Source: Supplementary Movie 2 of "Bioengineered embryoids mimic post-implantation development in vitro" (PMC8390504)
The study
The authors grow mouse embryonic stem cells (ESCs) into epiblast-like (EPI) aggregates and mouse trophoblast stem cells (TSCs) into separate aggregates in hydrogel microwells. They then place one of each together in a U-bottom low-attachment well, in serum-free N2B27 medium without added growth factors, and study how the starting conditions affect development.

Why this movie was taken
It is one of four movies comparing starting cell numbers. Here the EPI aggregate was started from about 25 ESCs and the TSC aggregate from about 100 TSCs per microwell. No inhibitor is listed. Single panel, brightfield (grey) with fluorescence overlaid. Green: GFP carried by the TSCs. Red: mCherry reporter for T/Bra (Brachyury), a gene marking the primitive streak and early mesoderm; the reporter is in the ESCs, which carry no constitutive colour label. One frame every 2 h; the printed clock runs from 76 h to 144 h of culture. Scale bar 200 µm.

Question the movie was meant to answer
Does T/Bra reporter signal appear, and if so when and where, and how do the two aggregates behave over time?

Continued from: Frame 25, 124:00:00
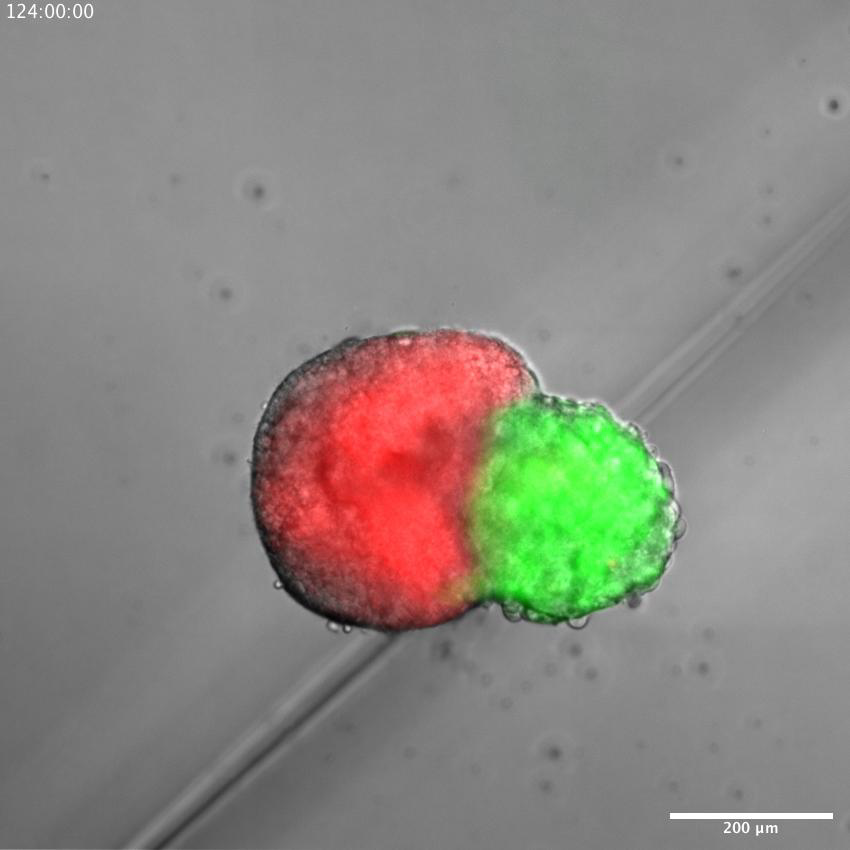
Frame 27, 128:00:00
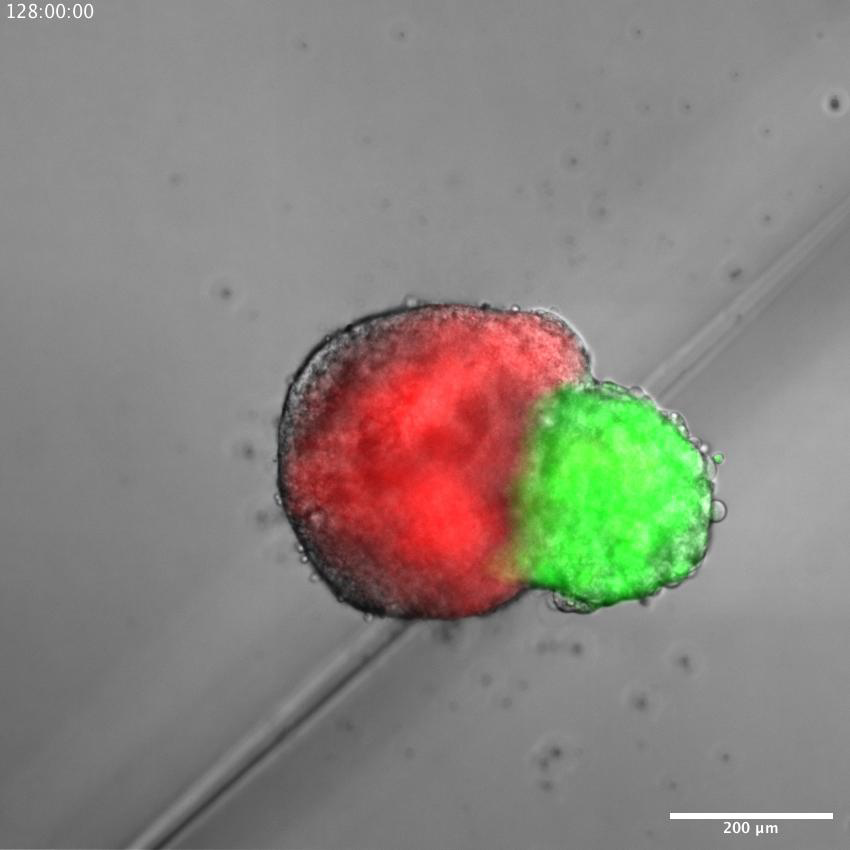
The EPI cells keep sorting into stronger and weaker T/Bra territories. The bright interior narrows to two lobes, one of them close to the junction, while the far half dims further and the rim on the far flanks becomes almost reporter-free. This pattern moves with the tissue while the embryoid swings by about 10° and back, so focus or viewing angle alone is a less likely cause. Outer cells have probably reduced T/Bra transcription, perhaps on leaving a streak-like state, with division diluting old mCherry; thinner tissue at the rim could still contribute.

Dim patches separate again in the core by 126 h and now form an irregular chain, so the merging at 124 h was probably projection. Folds, cavities or low-expressing cells remain possible. The EPI body, about 390 µm across its broad axis, is slightly larger, but shows no elongation.

TSCs hold their size and broad contact, yet a small GFP-positive body now sits just outside their edge, showing that at least some shed material comes from TSCs.

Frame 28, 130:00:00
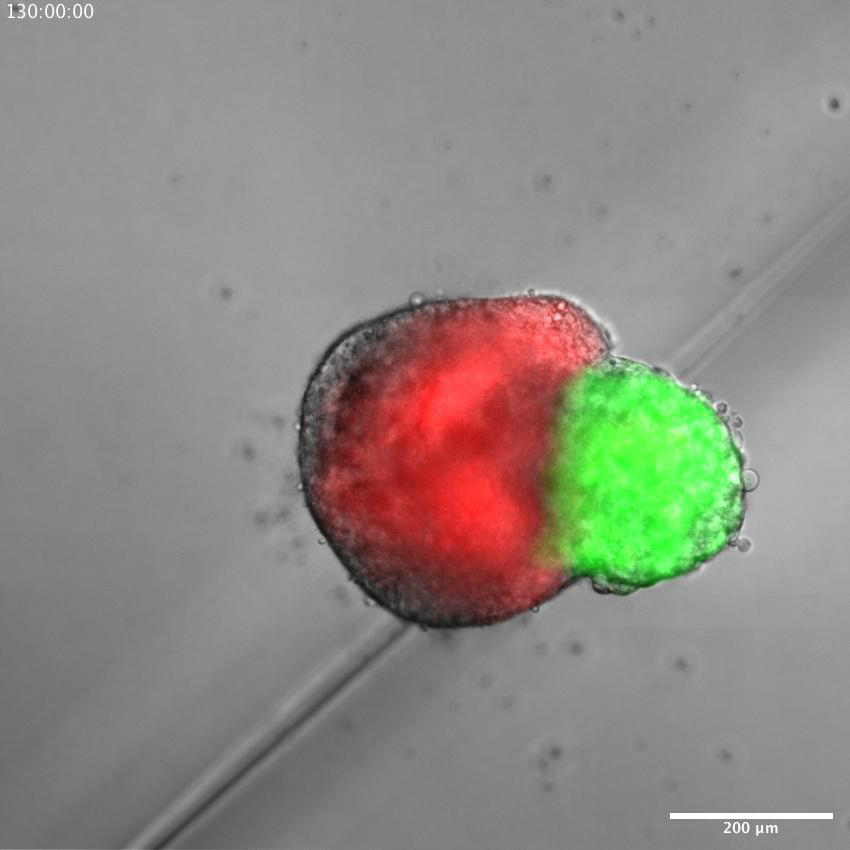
The EPI cells hold a stable regional T/Bra pattern while the reporter-poor outer zone deepens slightly. Both bright lobes keep their places relative to the TSC contact as the embryoid drifts 25–40 µm and turns about 5°, so they are territories within the tissue. The far pole and its flanks lose a little more signal, consistent with outer cells having reduced T/Bra transcription while older mCherry fades or is diluted by division. Thinner tissue at the rim could still exaggerate this.

The EPI shoulder beside the junction stays T/Bra-positive and now bulges further over the TSCs, sharpening the notch. The EPI body spans about 405 µm across its broad axis, a small increase that could reflect growth or a slight roll. Growth against a firmly attached partner probably pushes the shoulder outward, but it is not yet axial elongation.

The TSCs keep their size and a contact of about 250 µm. The small GFP-positive body is no longer visible at their edge, consistent with a loose fragment.

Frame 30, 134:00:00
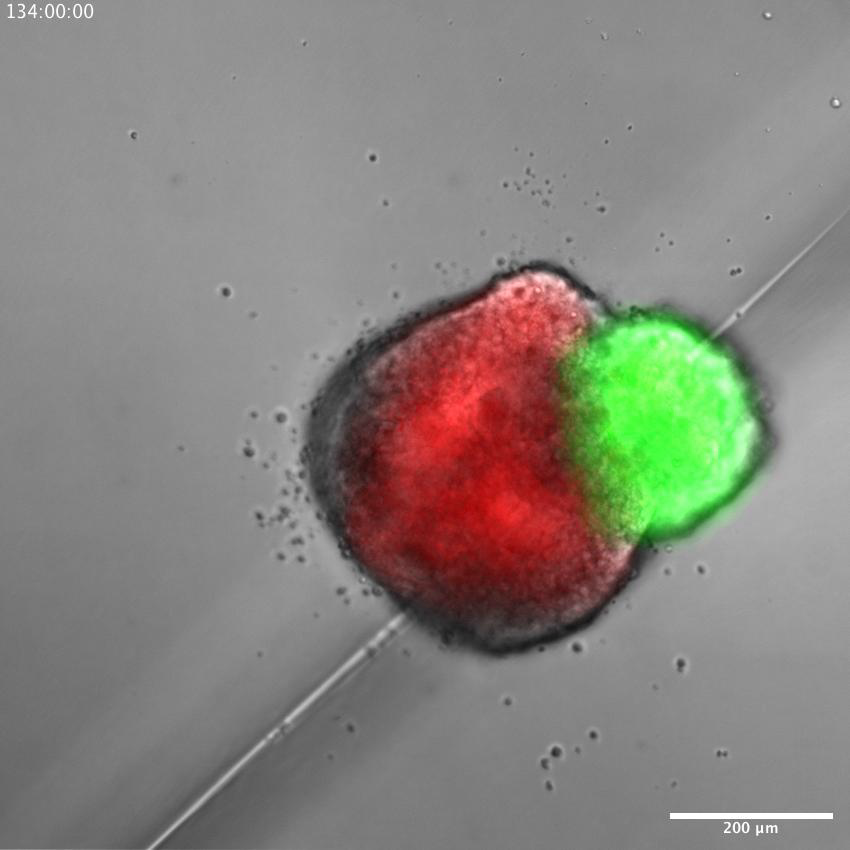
The EPI tissue pushes its T/Bra-positive shoulder outward, changing from a rounded body to an asymmetric one. The shoulder beside the junction deepens slightly by 132 h, and by 134 h it stands out as a blunt bump with a concave flank behind it. EPI now spans about 470 µm roughly parallel to the TSC contact, against 405 µm at 130 h. Mesoderm-like cells may be driving local outgrowth, through proliferation or convergent movements, and this could be early elongation. However, the embryoid also turned 15–20° after 132 h and the focus shifted toward the well floor, so rolling and blurred edges may exaggerate the gain.

The far pole remains a reporter-poor crescent, and both bright lobes turn with the tissue, supporting stable T/Bra territories. Their softer signal and the less distinct dim patches could be focus effects.

The TSC contact holds at about 250 µm. Fewer rounded bodies show on the TSC edge, which could mean loss or defocus, while the sharper debris is not evidence of new shedding.

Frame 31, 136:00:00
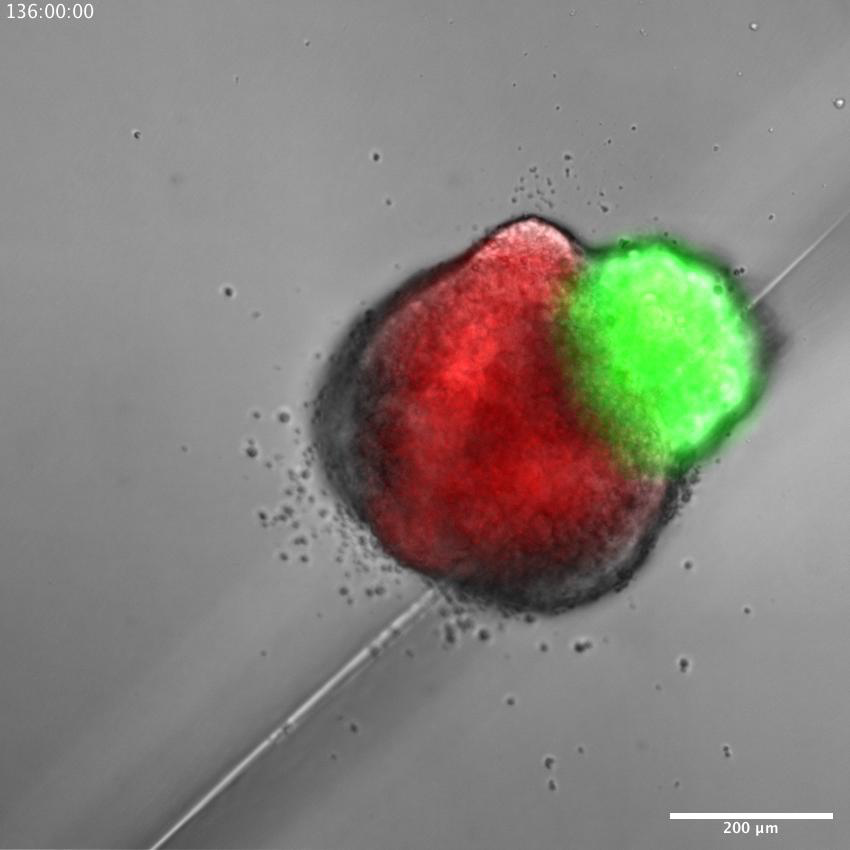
The EPI tissue keeps its new asymmetric shape while most of the change is whole-body movement. The shoulder persists as a compact, T/Bra-positive knob with a clearer concave flank as the embryoid drifts about 60 µm and turns roughly 10°. That makes real local outgrowth more likely than a passing view, but the span of about 480 µm barely exceeds that at 134 h, so sustained axial elongation is not shown. Mesoderm-like cells may be growing or rearranging there.

The reporter-poor crescent at the far pole widens from roughly 50 to 80 µm, and the lobe farther from the knob dims while the other stays bright. Outer cells probably continue to reduce T/Bra transcription, although a slight roll could expose more of this zone.

TSCs keep their size and broad, clear contact with EPI. Many particles appear where the EPI body has withdrawn, so they were probably hidden beneath it rather than newly shed.

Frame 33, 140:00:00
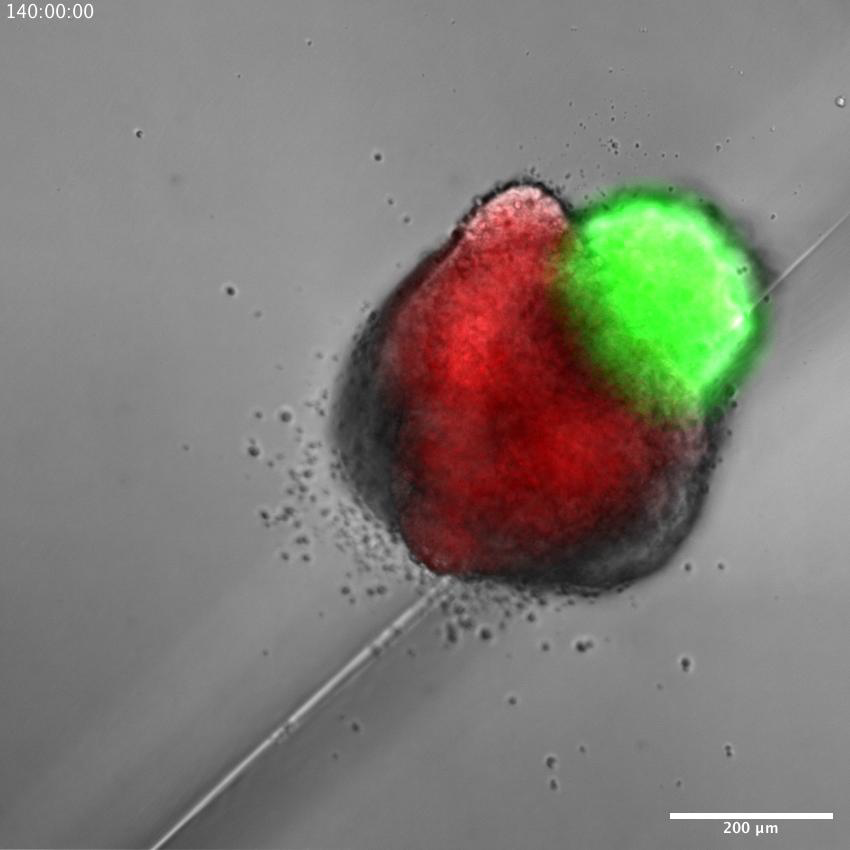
The EPI tissue sharpens into two unlike ends: a T/Bra-positive knob beside the junction and, across the body, a reporter-poor bulge. The knob persists but barely projects further, so outgrowth there has slowed. The opposite flank, by contrast, swells past the edge of the TSC contact, and its pale zone widens from about 50 to 90 µm. These cells have probably lowered T/Bra transcription while still expanding, though a slight roll could expose more of them. EPI spans about 510 µm, against 480 µm before; this suggests asymmetry rather than clear axial elongation.

The outer pale zone is not one continuous crescent: a weakly T/Bra-positive wedge reaches the surface between two reporter-poor regions, so position alone does not set the loss.

Small rounded bodies now stud the knob, probably partly debris it met while drifting about 40 µm and turning roughly 10°, mostly before 138 h. TSCs keep their size and contact of about 260 µm.

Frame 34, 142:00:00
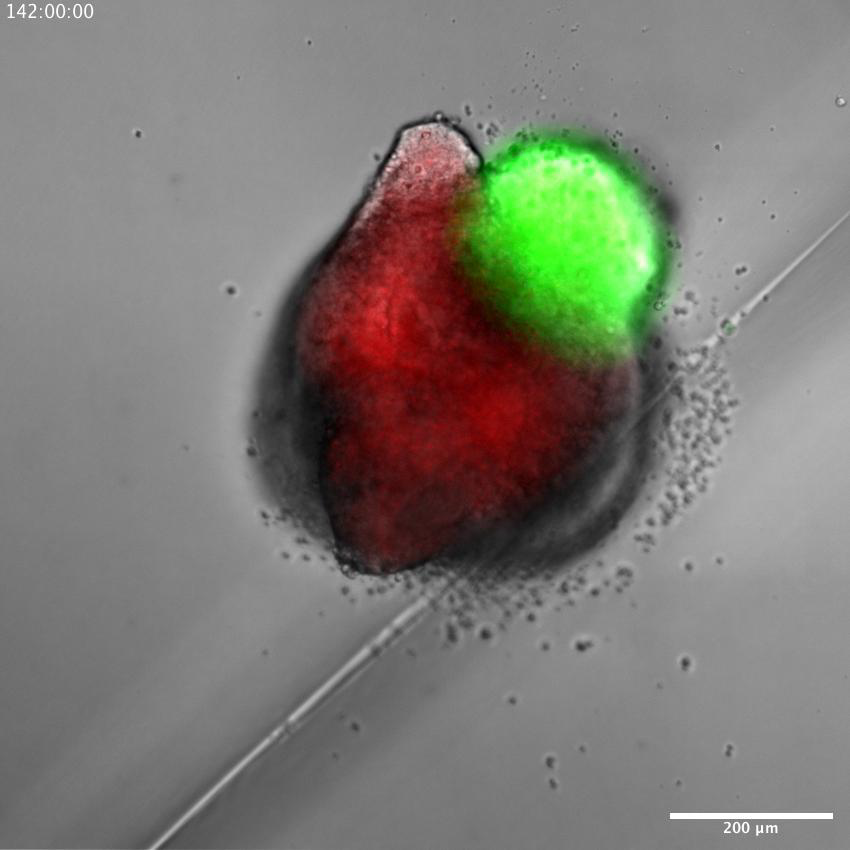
The EPI tissue becomes clearly longer between the T/Bra-positive knob and the weakly positive wedge, from about 490 to 555 µm. Some 50 µm of the gain lies between the knob tip and the nearer bright T/Bra lobe and only about 15 µm behind that lobe, so the outgrowth beside the TSCs accounts for most of it. Mesoderm-like cells may be rearranging convergently, but 65 µm in 2 h is fast, and tilting as the TSC end drifts roughly 130 µm and the embryoid turns about 10° could account for part of it. This strengthens the case for elongation that I doubted at 140 h.

T/Bra reporter weakens as the tissue lengthens, by about a quarter in the knob and a tenth in the lobes. EPI cells are probably lowering T/Bra transcription here too, though tilt and focus could contribute.

The reporter-poor flanks swell beside this T/Bra-positive axis, and a mark on the well floor now shows through one bulge. That tissue is therefore probably thin or fluid-filled rather than densely packed, so thinness may explain some of its weak signal alongside reduced T/Bra transcription.

The knob looks smoother, supporting loose debris as the source of many of its surface bodies. TSC size and contact remain similar; the newly exposed particles mark the embryoid's former position.

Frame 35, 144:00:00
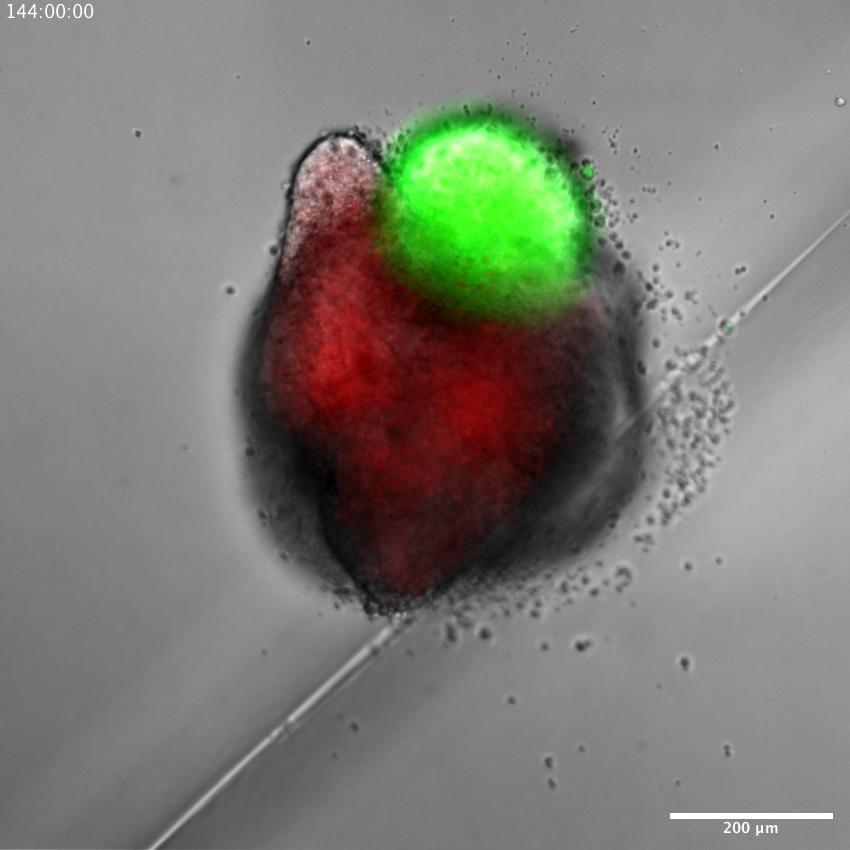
The EPI tissue keeps elongating as its knob becomes a blunt finger beside the TSCs, now roughly parallel-sided and about 110 µm wide. From knob to wedge it measures about 590 µm, some 30 µm more than before. The gain is shared: roughly 10 µm between the finger tip and the nearer bright T/Bra lobe, and 20 µm between that lobe and the wedge, so the finger itself lengthens less than in the last interval. A second interval of lengthening supports real axial outgrowth, probably by mesoderm-like cells rearranging or proliferating, although the embryoid turned about 15° and may also have rolled.

T/Bra reporter fades again, by about a tenth in the interior lobes and over a third near the finger's tip, which is now little more than a quarter as bright as the nearer lobe. This differs from elongating gastruloids, where T/Bra marks the protruding end [PMC5702072]. Finger cells may be leaving the T/Bra state, though thin tissue and changed depth could contribute. The reporter-poor flanks persist, and one now reaches up beside the TSCs, with the floor mark still visible through it.

The TSCs remain a compact, firmly attached ball. Rounded bodies line its free edge, at least one GFP-positive, so TSC shedding probably continues.

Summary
The EPI and TSC aggregates fuse into one body without factors added to the medium, and the EPI tissue then patterns and changes shape. They touch broadly by 78 h and hold a clear contact about 250 µm wide from 112 h, so adhesion joins them without obvious mixing. EPI cells show T/Bra reporter from 98 h, first in the half facing away from the TSCs, then through nearly the whole tissue by 106–108 h. Self-amplifying Wnt and Nodal signalling probably drives this spread, as in gastruloids, which polarise T/Bra without extraembryonic tissue [PMC5702072]. From about 122 h the outer EPI dims, and by 128 h T/Bra reporter is concentrated in interior lobes, probably through lower transcription combined with thinner tissue at the rim. From about 134 h the lobes fade too, and total reporter signal falls by more than a third between 128 and 144 h, though focus and tilt contribute. A shoulder beside the TSCs stands out by 134 h and becomes a blunt finger by 144 h. EPI grows from about 210 µm across to about 590 µm long, while the TSC ball changes little (about 250–270 µm) and sheds some cells.

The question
T/Bra reporter does appear in EPI cells: below detection through 96 h, regional and far from the TSCs at 98 h, near-global by 106–108 h, then regional again from about 122–128 h and fading by 144 h. The aggregates fuse by 78–86 h, stay joined, and the EPI body becomes asymmetric and elongated (134–144 h). The movie therefore answers when, where and how the tissues behave for this embryoid, although the exact onset is uncertain: mCherry lags transcription, and background haze returns at 98 h, so weak earlier signal may have been hidden. It does not show whether TSCs cause, position or delay T/Bra. The companion movies, one embryoid each, suggest that starting ESC number matters: with 25 ESCs and 25 TSCs the reporter also starts away from the TSCs (faint from about 88–90 h) and becomes near-global, whereas with 100 ESCs, with either TSC number, it appears late (about 112–118 h) on one flank beside the junction and stays regional. None is an EPI-only control.

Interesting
First, T/Bra begins away from the TSCs, as in the 25/25 companion, yet beside them in both 100-ESC companions. A simple, general inhibition by TSC contact is therefore unlikely; EPI size or state may decide where activation starts. The position is fairly certain, the cause is not. EPI-only aggregates of both sizes, killed or BMP4-deficient TSCs, and live Wnt and Nodal reporters would help separate these.

Second, reporter-poor EPI flanks swell late, and the floor mark shows through one at 142–144 h. A reporter-poor bulge also forms late in the 25/25 companion. They could be fluid-filled or a thin epithelium of another identity, such as endoderm- or amnion-like. Translucency is clear, identity is a guess. Sectioning and staining for SOX17, FOXA2, TFAP2A and laminin, with dextran labelling of cavities, would test it.

Third, the finger emerges beside the TSCs, yet its T/Bra reporter falls as it lengthens, until its tip is only about a quarter as bright as the nearer interior lobe. It may not be a typical posterior growth zone, which in gastruloids keeps T/Bra at the protruding end [PMC5702072], or its cells may have left the T/Bra state. Outgrowth is likely, though rolling may exaggerate length. Light-sheet tracking, EdU labelling and staining for T, CDX2, SOX2 and TBX6 would distinguish these.

